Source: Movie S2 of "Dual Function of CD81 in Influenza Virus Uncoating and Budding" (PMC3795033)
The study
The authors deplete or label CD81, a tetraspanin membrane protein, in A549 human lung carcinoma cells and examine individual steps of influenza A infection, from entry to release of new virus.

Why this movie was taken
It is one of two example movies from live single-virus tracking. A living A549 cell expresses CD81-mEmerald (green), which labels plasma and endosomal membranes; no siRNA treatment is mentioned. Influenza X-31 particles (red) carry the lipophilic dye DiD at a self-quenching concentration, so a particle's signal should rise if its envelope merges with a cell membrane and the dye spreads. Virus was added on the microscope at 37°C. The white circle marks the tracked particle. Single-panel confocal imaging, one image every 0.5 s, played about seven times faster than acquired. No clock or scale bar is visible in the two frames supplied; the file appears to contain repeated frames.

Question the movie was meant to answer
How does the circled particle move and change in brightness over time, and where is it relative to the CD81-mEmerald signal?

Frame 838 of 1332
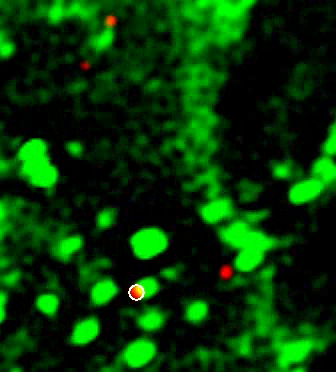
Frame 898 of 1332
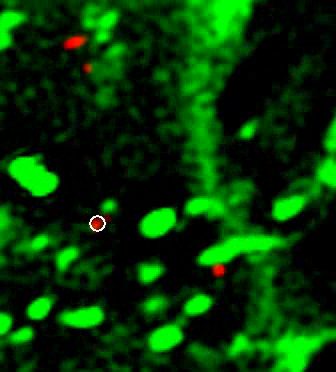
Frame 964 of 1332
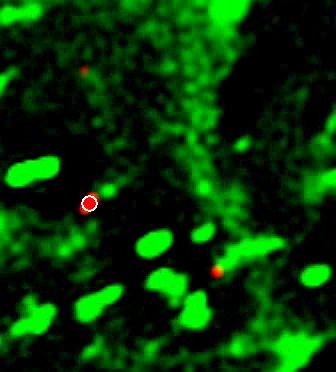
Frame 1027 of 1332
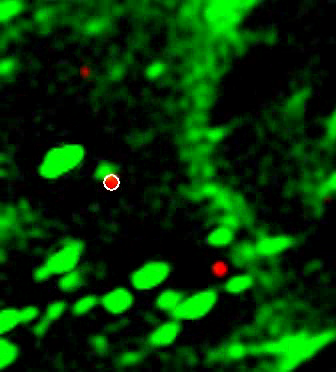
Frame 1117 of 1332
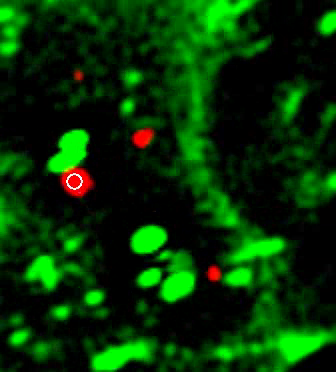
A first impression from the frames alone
A small CD81 body docks on the virus carrier and disappears from its side just before DiD dequenches. Frames: the particle jumps onto a nearly stationary CD81 body at 1000-1003 and overlaps it strongly to 1009. The two stay in contact until the body fades beside it by about 1033. The DiD spot then broadens at 1042 and stays broad, with the particle almost still and the edge virus unchanged. Knowledge: endosome contact and fusion can deliver acidity or late-endosomal components, and low pH triggers haemagglutinin. Inference: the CD81 body may have merged with the CD81-poor carrier, diluting its CD81 below detection and triggering lipid mixing a few seconds later. If so, fusion would need a CD81 compartment shortly beforehand without occurring inside a visible one. This is one event, and the body could simply have left the plane.

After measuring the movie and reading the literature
Virus touches CD81 body seconds before dye release
In one movie, a tracked influenza particle touches a small CD81-bearing body for about seven seconds, the body goes dim, and about three seconds later the virus dye spreads; whether the body merged, left or merely tilted out of view cannot be told, and a link to fusion is untested.

What cannot be settled comes first. Whether the CD81 body merged, exchanged material or left needs z-stacks and a pH or content marker, and whether such contacts precede fusion more often than chance needs many tracks. Two fusion events were available.

The described order is real in this one event. The particle jumps onto a small CD81 body at 1000-1003, overlaps it to 1009 and stays against it to 1030. The body's green falls from about 53,000 at 1027 to 2,500 at 1033 while other CD81 structures are steady. Red outside the circle rises at 1042, passes 10,000 by 1045 and stays high with the particle almost still and the edge virus unchanged. By my figure-matched clock, contact lasts about 7 s and the lag is about 3 s.

The first reader missed the next images. At 1039 a CD81 streak leads away from the particle, and at 1042 a compact body with about three quarters of the lost signal lies 21 px away and moves lower left. I read this as the body leaving, at about 55%. It is not proof: a new body turns up by chance near a given body in 9-22% of cases (35-86 of 393). Full merger is less likely, because almost no green remains on the carrier.

Timing does not favour a trigger. Of 7 sustained CD81 contacts that ended before 1042, 1 was followed by a lasting DiD rise; of 3 episodes in which a nearby CD81 body abruptly vanished, 1 was (strictest linking). Earlier contacts may have come before the carrier was ready to fuse, so these counts do not exclude a trigger. Movie S1 does not repeat the disappearance (0 of 1). A CD81 body arrives there just before dequenching, but 14 similar green rises came earlier.

The paper plots the same dye jump at about 403 s, and its 400 s panel shows the contact without comment. The legend's 422 s matches a later enlargement at 1117, after a second DiD spot joins the first. Smaller rises at about 350-385 s in the plotted trace precede this contact.

The nearest known case is PMC6347298, where an influenza pseudovirus carrier transiently meets an IFITM3 endosome and then fuses without it. Mergers of dengue and retrovirus carriers with marked endosomes are also known. What remains new is the CD81 marker and the short lag, seen once.

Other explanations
1. Full merger with the CD81-poor carrier, CD81 diluted below detection and acidity delivered (about 12%). For: fading in place over about 1.5 s beside a nearly still particle, DiD spread about 3 s later. Against: about 57,000 units of green vanish and background-level green is left on the carrier, hard to get by dilution into a near-diffraction-sized spot. Untested with any pH or content marker.
2. Brief kiss-and-run exchange, then departure (about 13%). For: fits the order and timing. Against: no marker; 6 of 7 earlier contacts ended without lasting dequenching.
3. The body left the plane and the 1039-1042 object is another endosome (about 20%). For: chance reappearance is 9-22% and abrupt losses are common. Against: the streak at 1039 points to the particle.
4. Global focus or display artefact (under 1%): other structures are steady.

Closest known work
PMC6347298 (passages opened), the nearest: influenza pseudovirus in IFITM3-expressing A549 cells. Fig. 3G-I and S3 Fig legends describe a carrier only transiently meeting an IFITM3-positive endosome, then fusing without co-trafficking with it. Same: brief contact with a marker-positive endosome, then fusion in a marker-negative carrier. Differs: IFITM3 not CD81, content release not DiD, read as avoidance not trigger; it also shows carriers merging with IFITM3 vesicles with marker intensity rising, the opposite of the fading here. What is left as new: only the CD81 marker and the few-second lag, in one event.
PMC2592694 (passages opened): 45% of dengue carriers gain Rab7 by merging with an existing Rab7 endosome, later dequench. Minutes, other virus and marker.
PMC4065388 (passages opened): retrovirus carriers merge with existing Rab5 endosomes, then fuse.
PMC8041880 (passages opened): model of endosome fusion and fission in maturation and viral escape.
PMC3795033: source paper, opened.
Other searches found no CD81 case.

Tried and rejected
Global focus change: rejected. Green bleed-through: unlikely, green is lowest when DiD is brightest. Motion smear as the 1042 broadening: rejected; earlier values above 9,000 (841, 844, 877, 940, 952, 964) are isolated. First base-rate script (9 of 393 fades, 4 of 393 new bodies) was discarded because it failed its positive control, missing the body at 1042; the corrected script caught both the 1027 loss and the 1042 body, and its higher chance rates weakened my reading. The body tracker is crude and its counts depend on linking radius; neighbouring body-images are not independent. S1 arrival as a repeat: not supported, 14 similar green rises came before it.

